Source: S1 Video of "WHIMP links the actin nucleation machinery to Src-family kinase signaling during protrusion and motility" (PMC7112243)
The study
The authors study WHIMP (Gm732), a mouse protein whose sequence contains a WCA domain like those of WASP-family actin nucleation factors. They raise or lower its level in cultured mouse cells and examine actin, the cell edge and cell movement.

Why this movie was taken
It is a competition-type wound assay with B16-F1 mouse melanoma cells. Cells were seeded in two chambers separated by a 0.5 mm silicone barrier, which was removed to leave a cell-free gap. Cells in the top chamber received a control siRNA; cells in the bottom chamber received siWHIMP-a, one of the independent siRNAs against WHIMP. Both face the same gap. Imaging is phase contrast only, with no fluorescent marker, using a 10x objective at 37°C. The methods give one image every 5 min for 12 h after barrier removal; the file has 157 frames, so the exact duration is unsure. No clock or scale bar is visible in the frames supplied.

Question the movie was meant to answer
How do the cells on each side of the gap behave over time, and do the two sides differ?

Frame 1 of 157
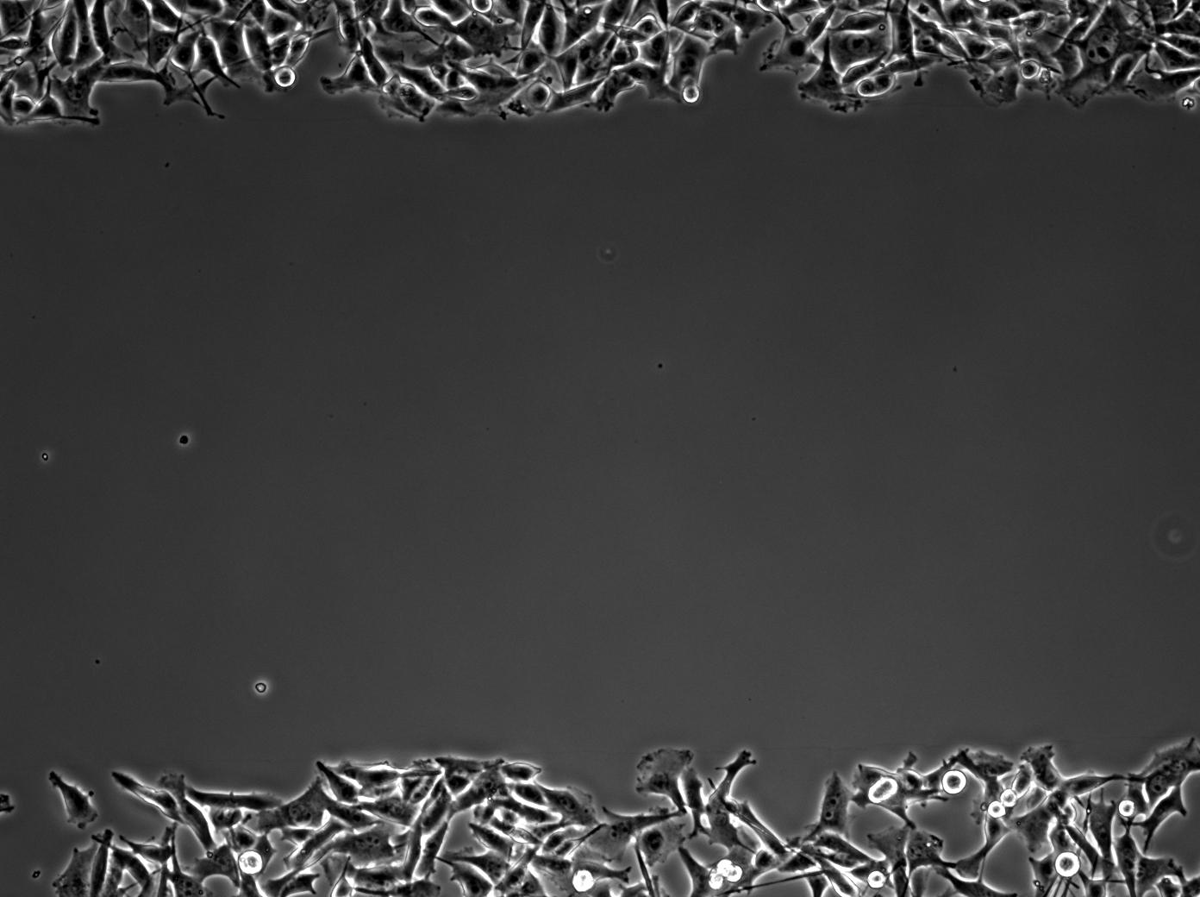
Two populations of B16-F1 melanoma cells face each other across bare substrate, control cells above and WHIMP-depleted cells below, and neither has yet moved into it. B16-F1 cells are known to crawl with broad, flat lamellipodia, in which Rac and the WAVE complex switch on Arp2/3 to build branched actin that pushes the membrane forward, while adhesions grip the substrate and myosin pulls up the rear. A free edge gives border cells an open side to protrude into, whereas contact with neighbours restrains those behind. WHIMP carries a WCA domain, the module through which WASP-family proteins activate Arp2/3, so the assay asks whether lowering it changes how cells protrude and advance. Phase contrast reports cell shape and position, not actin itself.

Both fronts still follow the line of the removed barrier, and few border cells show a broad lamellipodium pointing into the gap. The control cells are tightly packed. The knockdown cells are looser, with openings between them, many spindle-shaped or angular, and a few stand nearly alone. That uneven starting density could itself affect advance, through crowding or contact. Scattered round, phase-bright cells on both sides are probably dividing, dying or poorly attached; one frame cannot tell which.

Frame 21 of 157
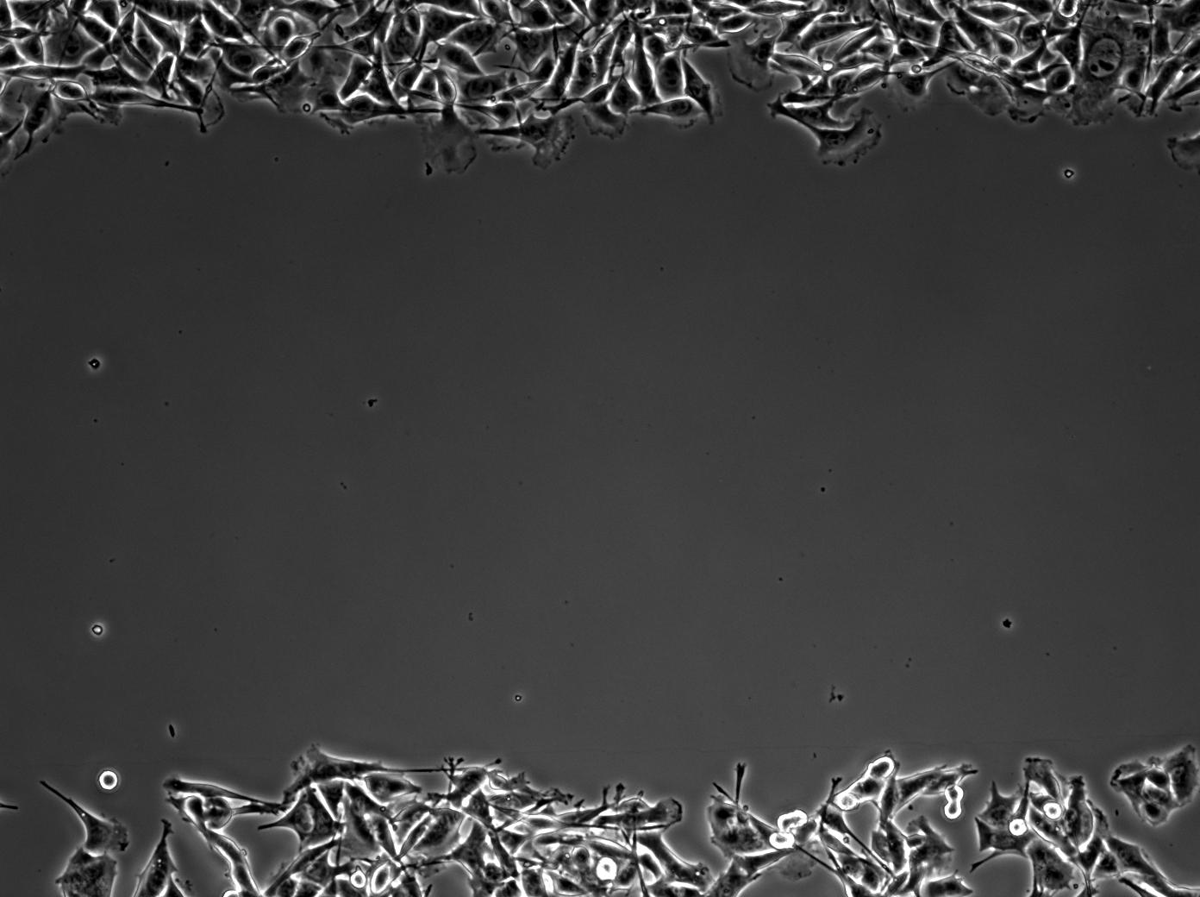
The control cells have begun to invade the gap over roughly 100 minutes, while the WHIMP-depleted front has not advanced at all. After about the first half hour, individual control border cells spread thin, broad fans onto the bare substrate, and several cell bodies now follow. These are lamellipodia by shape, probably driven by Rac, WAVE and Arp2/3. The cells behind stay packed, so the front becomes scalloped as a few leading cells move first; on average it has crossed about 4% of the gap.

The knockdown cells are not immobile: they change shape, slide along the edge and exchange neighbours, but their protrusions are mostly narrow and spiky. One border cell is an exception. It held a broad fan for about 70 minutes, freeing its rear and sliding along the edge, before narrowing and drawing back within about 10 minutes. Protrusion can thus persist there, but this one was directed sideways rather than into the gap. Scarce outward fans fit reduced branched-actin protrusion, though lower density or poorer attachment could contribute. One round knockdown cell became a bright pair, probably by division, and the pair remains poorly spread about an hour later.

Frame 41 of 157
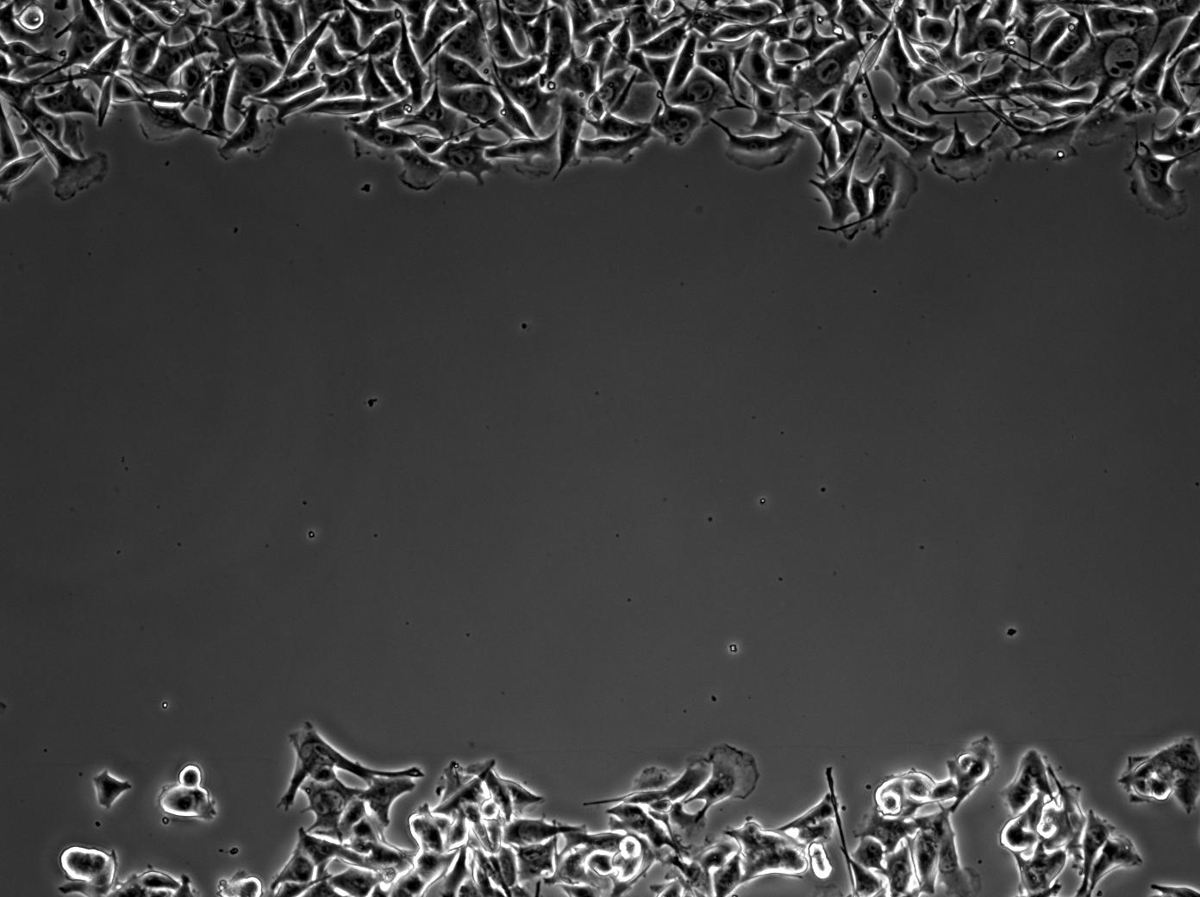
The control cells keep converting protrusion into forward movement, while the WHIMP-depleted border loses ground. Control border cells renew broad fans and their bodies follow. At one site, the single leading cell of the previous interval has become a small group that is now the farthest point of invasion, with the packed population still close behind it, so advance spreads beyond isolated pioneers.

The knockdown edge recedes by about 3% of the gap on average, mostly at its sparse flanks, where elongated cells round up or pull back; its denser middle stays near the barrier line. Broad fans still form. One cell near the middle has kept one for roughly 50 minutes while travelling partly sideways, whereas a second fan nearby narrowed as its cell rounded. Depletion therefore does not abolish lamellipodia; it may make them rarer or less productive.

Adhesion also looks unsettled: one isolated round cell flattened into a small angular one, whereas an elongated neighbour shortened and rounded into lobes. Poor attachment, stress from transfection or low density could therefore contribute to the lag.

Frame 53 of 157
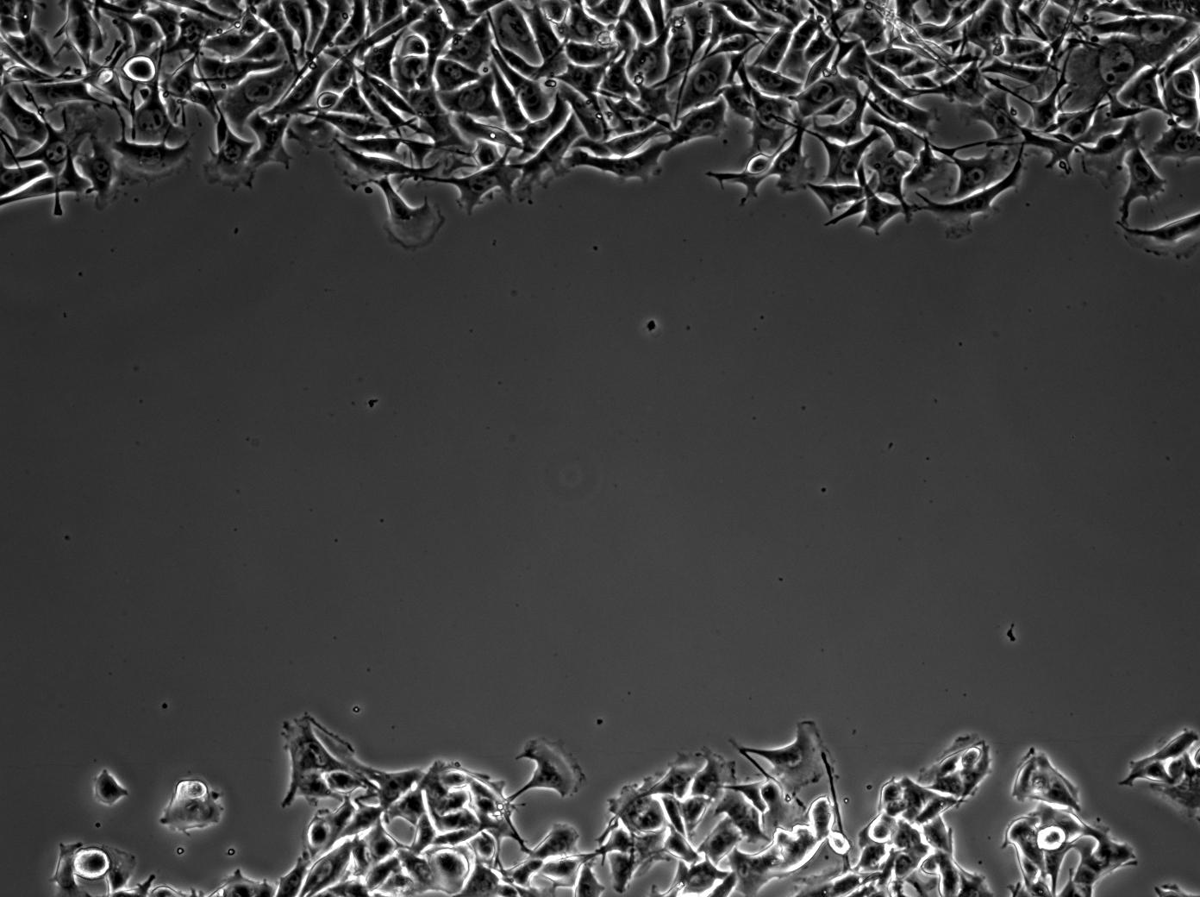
The control front advances by filling in, while the WHIMP-depleted cells polarise and move without gaining ground as a front. The control group that had gone farthest has nearly stalled over this hour. Border cells elsewhere have caught up, and a new leader with a broad fan now reaches even slightly farther than that group, so leadership passes between cells rather than staying with one pioneer.

The persistent fan among the knockdown cells first became a crescent, then broke into an angular edge as its cell kept sliding sideways along the border. Nearby, another cell has pushed out of its cluster with a crescent fan and a thin tail still tethered behind. Both suggest that lamellipodia form but are poorly steered into the gap, or that rear release is slow.

The isolated lobed, rounded cell has flattened with a thin skirt, and some other bright cells are spreading too. Poor attachment is thus at least partly reversible, yet spreading has not brought frontal advance so far.

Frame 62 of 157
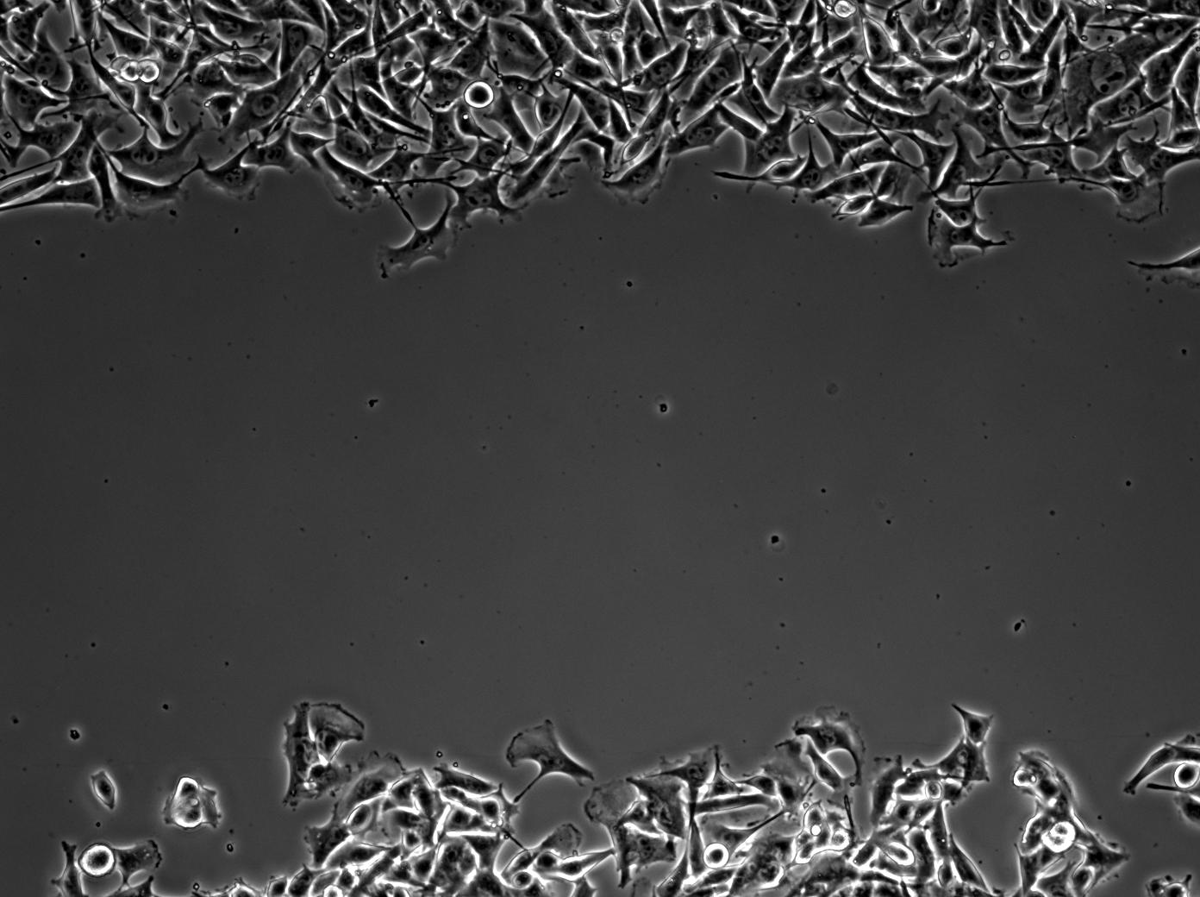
The WHIMP-depleted cells can launch lamellipodia straight into the gap, but this interval shows one failing to become advance. A border cell threw out a thin, wide fan within about 10 minutes; over the next half hour the fan hollowed, shrank and left a small two-pointed cell still joined to its cluster. Poor steering therefore cannot explain every stall: here the protrusion probably lacked lasting adhesion or sustained actin assembly, while the cell body stayed behind.

The persistent sideways traveller stretched a long tail and kept a ruffled fan, then lost the tail between the last two images. Such abrupt release suggests that myosin tension finally overcame rear adhesion, so slow detachment fits this cell.

The control front gains modestly. Its fan-bearing leader has pulled its body outward on a thin tether, and a second leader has emerged farther along. Behind the front, a long-rounded control cell has just become a pair, evidently by division, and another has rounded up, probably for mitosis.

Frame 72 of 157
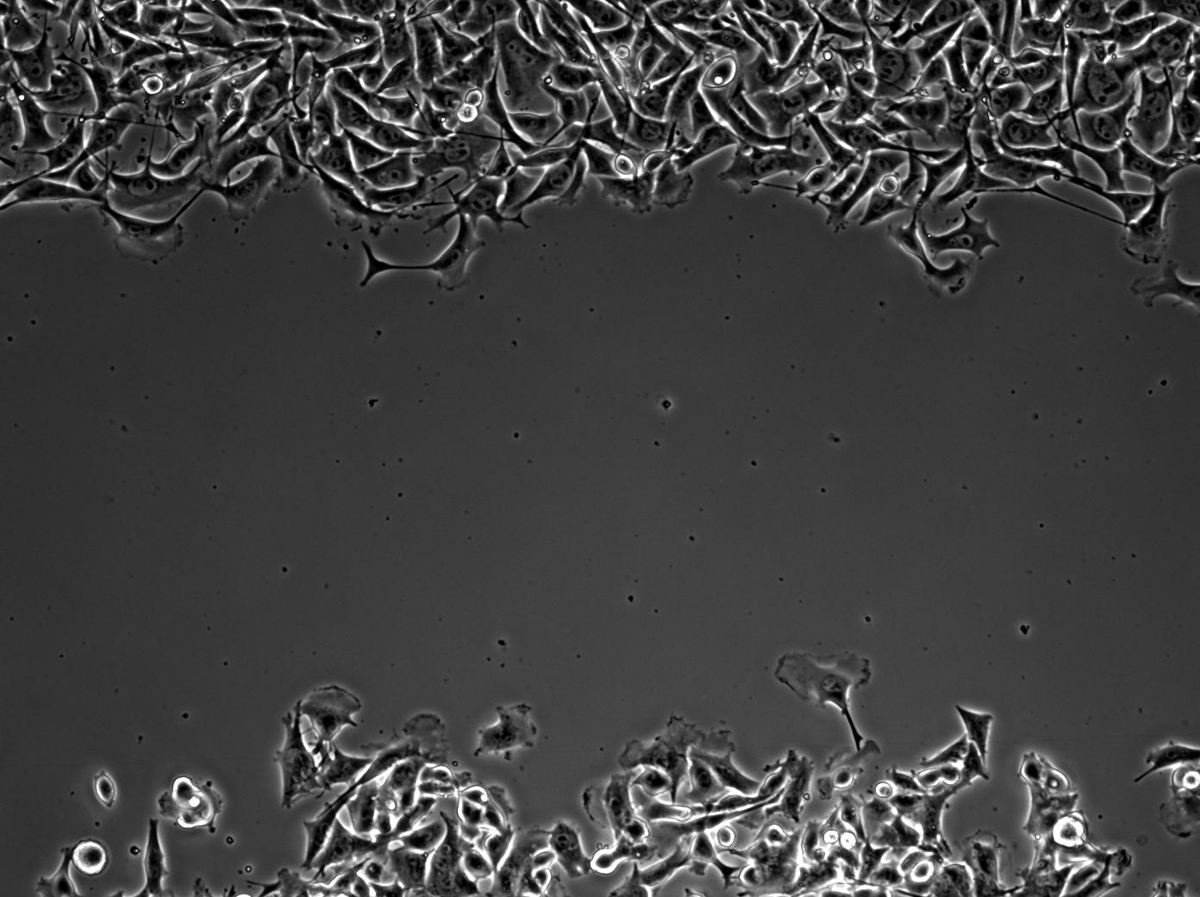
A WHIMP-depleted cell now completes a productive migration step into the gap, so depletion does not block sustained protrusion, translocation or steering. Over about 50 minutes, its fan narrows to a hook, re-expands and stays at the front while the cell stretches; its body then draws forward behind a thin tail. The renewed lamellipodium probably gained enough adhesion for traction while myosin tension pulled up the rear. This cell outpaces the control leaders here, though most of the knockdown front stays put.

Another knockdown cell, tethered at the start, loses its tail, and its broad fan collapses through a crescent into a small cell ruffled on several sides. It moves little, suggesting that detachment alone is insufficient without one dominant leading edge. Other border cells in the central cluster have spread ruffled fans.

Competing edges also slow control cells: one leader stretches between a small foot and a new fan, gaining little ground. Behind the front, the control cell suspected of mitosis became a pair after about 40 minutes, confirming division.

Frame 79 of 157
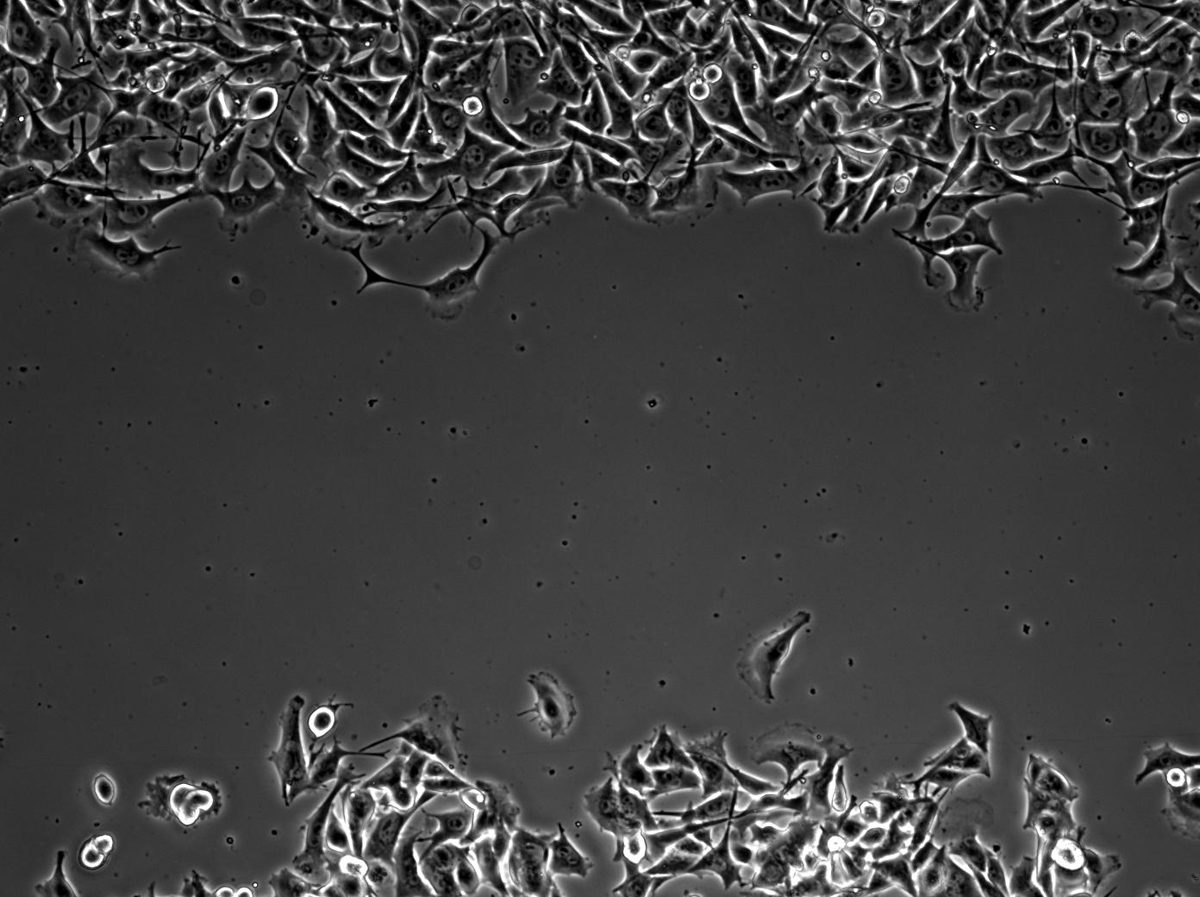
Two WHIMP-depleted cells now migrate alone, so their motility machinery works, though their paths bend along the gap. The pioneer freed its tail within about 5 minutes; its fan then swung sideways and re-formed as a crescent, carrying the body obliquely outward until the cell narrowed to a spindle. Losing the tail probably released tension that had helped fix its axis.

The small cell that ruffled on several sides has settled on one crescent edge and moved away, trailing thin retraction fibres. This supports the idea that polarity, not detachment alone, limited it. In the central cluster, a border cell has built a new broad fan, yet the collective front hardly shifts.

A fan-bearing knockdown cell rounded up within 10–15 minutes, leaving retraction fibres, perhaps entering mitosis. Another round one split into a pair, so division continues. Control cells also divide behind their edge, while their leaders gain modestly, one still held between its foot and the sheet.

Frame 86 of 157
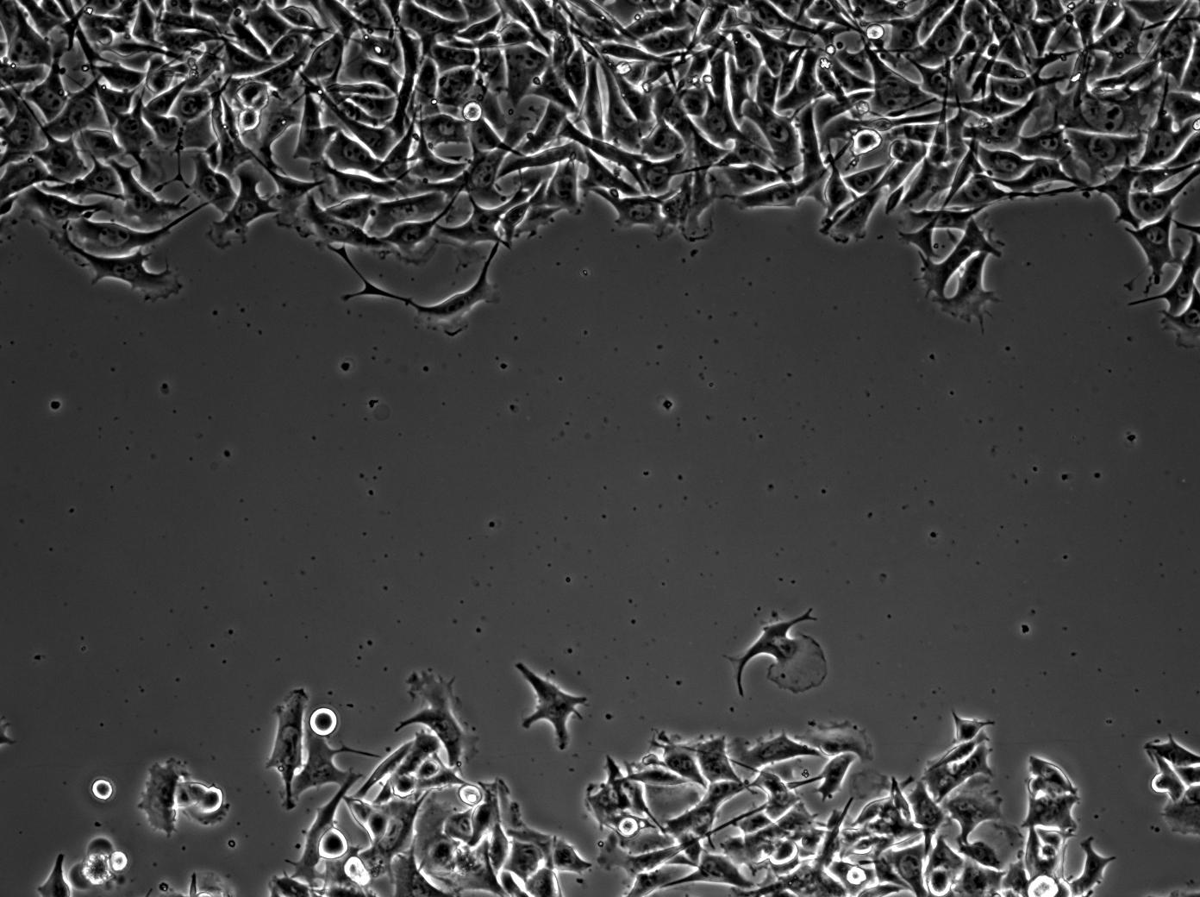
The solitary WHIMP-depleted pioneer has reversed its polarity, turning vigorous protrusion into a change of direction rather than advance. Its crescent edge lasted about 10 minutes, then thinned as a bud appeared on the opposite flank; within 15 minutes this became a broad rounded lamellipodium facing along the gap and back toward its own population. The old front now forms two concave arms, and the body has hardly moved. Rac and Arp2/3 activity probably shifted flanks while myosin drew in the old edge. So these cells can still build lamellipodia quickly, but keeping one stable is harder.

The other lone cell lost its crescent and became a nearly stationary, four-pointed star, apparently without a dominant front. In the central cluster, the border fan swung sideways along the edge.

The control leader remains stretched between foot and sheet, and its neighbours gain modestly; a rounded control cell divided behind them. The recently rounded knockdown cell stays round and undivided, so mitosis remains unproven.

